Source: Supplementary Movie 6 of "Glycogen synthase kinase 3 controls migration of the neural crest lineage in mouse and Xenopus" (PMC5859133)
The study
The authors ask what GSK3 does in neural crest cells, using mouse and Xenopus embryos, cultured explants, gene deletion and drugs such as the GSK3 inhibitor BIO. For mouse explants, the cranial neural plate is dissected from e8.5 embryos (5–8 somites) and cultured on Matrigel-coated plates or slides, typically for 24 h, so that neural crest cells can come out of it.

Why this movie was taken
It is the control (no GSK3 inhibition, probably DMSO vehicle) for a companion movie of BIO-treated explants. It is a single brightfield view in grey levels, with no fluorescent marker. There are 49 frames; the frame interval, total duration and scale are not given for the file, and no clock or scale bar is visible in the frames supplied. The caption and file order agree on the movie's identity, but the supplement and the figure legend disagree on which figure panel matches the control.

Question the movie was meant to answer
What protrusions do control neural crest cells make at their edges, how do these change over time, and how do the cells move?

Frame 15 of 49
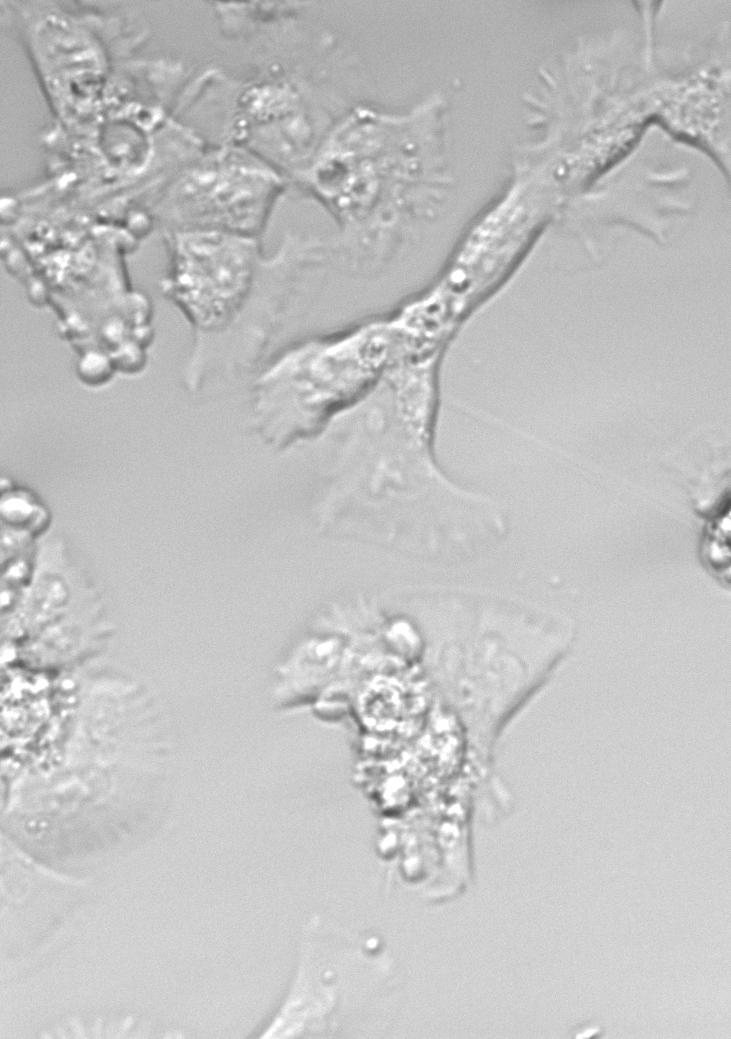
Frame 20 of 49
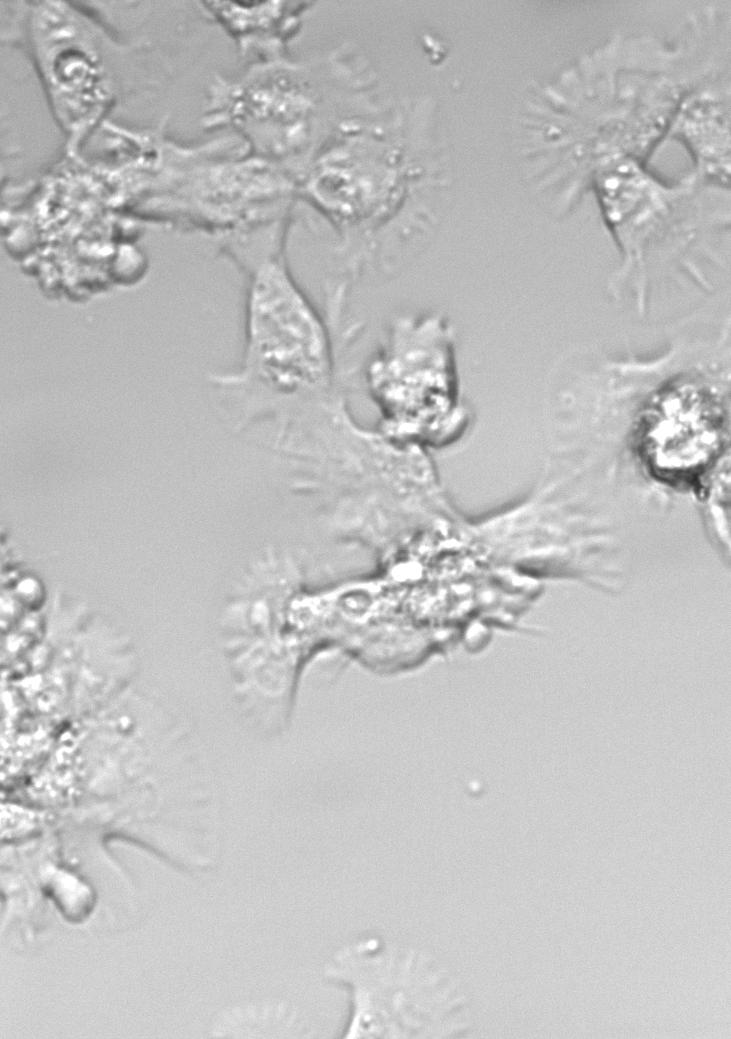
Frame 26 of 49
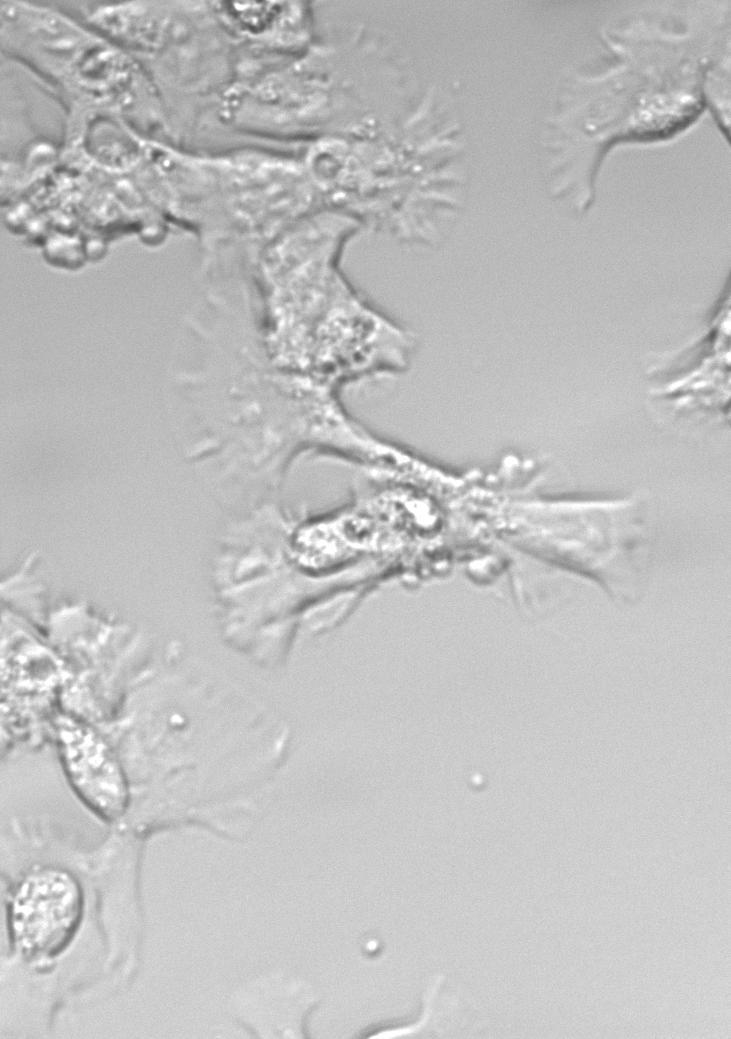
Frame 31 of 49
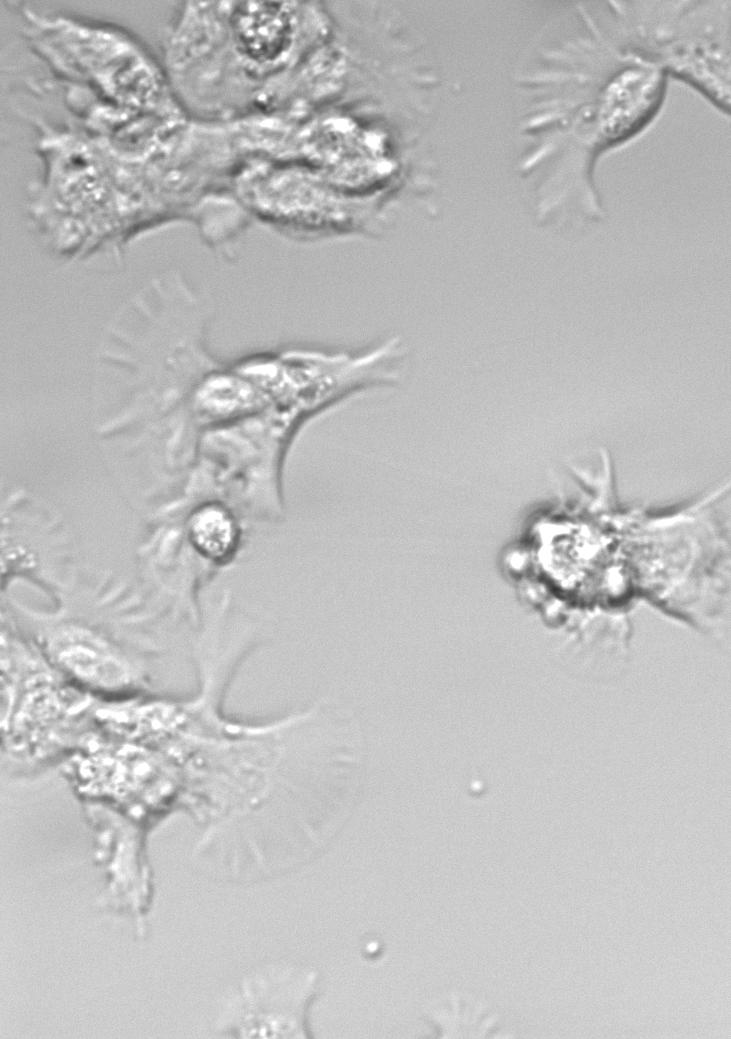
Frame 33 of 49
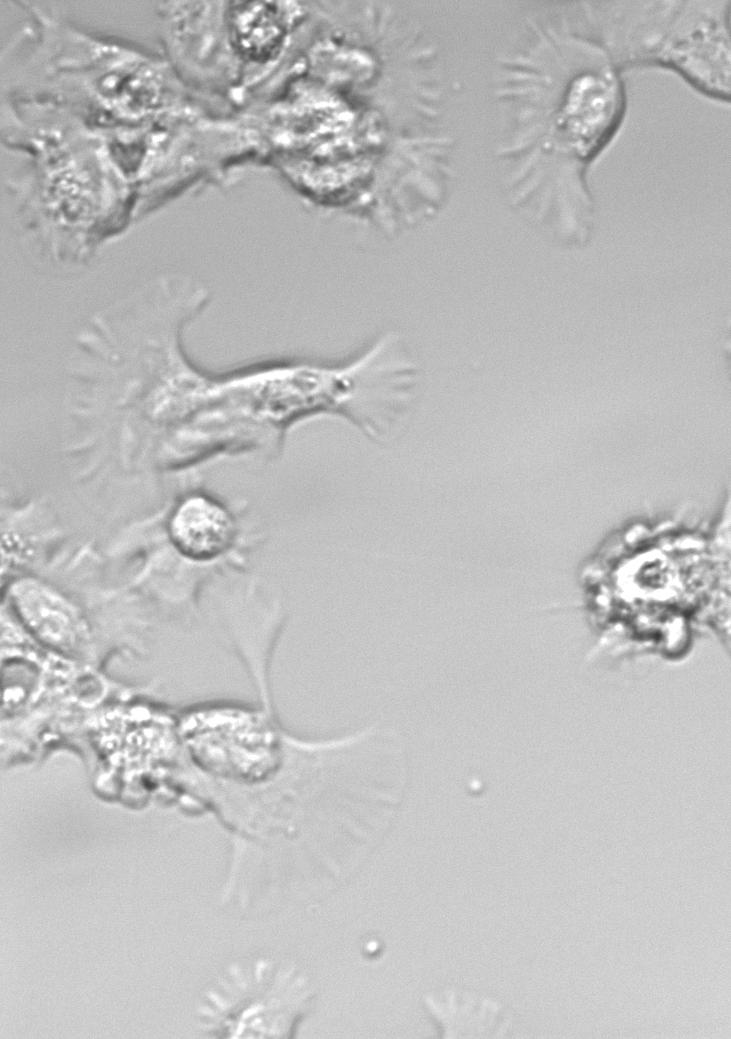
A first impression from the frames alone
A smooth refractile island persists inside a fan while its edge turns over. The pair's left fan carries a smooth raised patch (clear at 13-16, 20-22, 24-26) that keeps roughly its place in the fan while bodies shift, ribs change and the rear pulls in. Similar relief remains beside the small cell after the tear at 29-30, less clearly at 31-33. A second, M-shaped island persisted in another fan before that piece emerged as a probable cell. Lamellipodial actin normally turns over quickly, so something more stable sits there. My guesses are a flattened nucleus (so the fan is most of a cell), a trapped fold or vacuole, or an adhesion-anchored patch. Such islands might mark which fan survives a tear.

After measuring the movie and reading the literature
Smooth spots in cell fans may be nucleoli
Long-lived smooth spots inside the spread fans of a few cultured mouse neural crest cells are real, and the likeliest but untested reading is that they are nucleoli inside very flat nuclei lying just behind the moving edge, not a stable part of the edge itself.

What decides this finding, a DNA or nucleolar label in these living cells, does not exist for the movie. Everything below about identity is inference.

Flat migrating cells have a thin ribbed edge that turns over and an interior that does not. The question is which of these the persistent island belongs to.

The observation holds. The left-fan island can be followed in 19 of 19 frames, 13 to 31; afterwards, relief beside the small cell is too faint to assign. Its patch correlates better over time than the ribs around it (0.71 against 0.62 at four frames; background 0.33), a modest difference. It keeps a median of 38-57 px from the fan edge while moving more than 100 px with its cell, 40 px of it at the tear. Attached debris does not move. This argues against a substrate mark and a ruffle. The M-shaped island is visible in frames 5-19 but numerically secure only in 14-18.

The first reader did not use the best comparison. At upper left, frames 1-10, a well-spread cell has two such bodies, a smooth curved line ahead of them inside the ribbed edge, and granules packed behind. That is how a flat nucleus with nucleoli looks in relief (established knowledge). At frame 30 an oval line appears round the left-fan island too. So 2 of 4 fans show an outline; the M fan and the right fan do not. One cell in the BIO movie has similar bodies.

I therefore read the islands as nucleoli in flat nuclei at the fan base, about 70% likely. Against this: the missing outlines, the variable spacing of paired bodies, the changing length of the left island, and a round granular body beside it at frames 30-34 that could hold the nucleus instead. A vacuole is the main rival; pale bodies in Fig 5h do not settle it. If the reading is right, the contrast with fast lamellipodial actin is no puzzle, because the island is not part of the lamellipodium.

That islands mark surviving fans is not supported: of three fans followed, one lasted and two did not. No fans without islands were scored.

The source paper counts stable lamellipodia; the passages and figures I read do not mention these bodies. Label-free nucleoli are already known. The layout, nucleus behind the lamellipodium with organelles trailing, is clear in one cell only; nucleus-forward order is described for amoeboid cells.

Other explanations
Trapped vacuole or macropinosome, about 18%. For: smooth, bright, rounded; blebs and vesicles are common; Fig 5h has pale rounded bodies at the fan base that cannot be classified; the changing spacing fits. Against: the irregular M shape and the enclosing line in the reference cell. Needs a fluid-phase dye; cannot be run.
Membrane fold or ruffle, about 6%. For: length changes. Against: followed without a gap for 19 frames, no sweep back, roughly constant distance to the edge.
Adhesion-anchored patch or substrate mark, about 3%. Against: moves over 100 px in all and 40 px in one step while debris stays put. Needs paxillin or reflection imaging; cannot be run.
Optical artefact, about 3%. Against: fixed debris is stable and the island moves with its cell.
Islands mark fans that survive: not supported. Of three fans with internal relief whose fate I could follow, one (left fan) lasted through the tear and two did not: the reference cell collapses at frames 11-12 and the pair's right fan shrinks by frame 18. No fans without islands were scored, so this is a counterexample, not a test.

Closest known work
PMC6679011 (opened) is the nearest: label-free tomography of live HeLa cells shows the nuclear contour and several rounded dense bodies assumed to be nucleoli. Same: nucleoli seen without label inside a nuclear outline. Differs: quantitative refractive index, HeLa, not at a moving edge. What is left as new: only that such bodies sit at the base of fans in a few mouse neural crest cells, a minor point.
PMC9179490 (opened): in Dictyostelium the nucleus faces the expanding front with the centrosome behind; the authors suggest slow mesenchymal-like cells do the opposite. Relevant only to the nucleus-forward layout; no centrosome is seen here.
PMC11169520 (not opened, listing only): nucleoli detected by label-free holographic microscopy in human cells.
PMC5859133 (source, opened): stable lamellipodia, not these bodies.

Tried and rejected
Registered averaging to reveal an outline round the M and left islands: none before frame 30. Template search for M: not separable from textured cells in frames 5-13 and 19. Spacing between paired bodies: 23-43 px in the reference cell and 33-59 px in the M fan, with peak-finder slips, so rigid spacing is not shown and counts mildly against a fixed pair in one nucleus. The automated edge of the reference fan was unreliable, and the bright-line finder gave more than one peak in some frames. The debris finder jumped to other objects in some frames. Continuity of the M island with two bodies at frames 24-28 could not be proved through frames 20-23. No DNA, membrane, adhesion or fluid-phase test could be run.

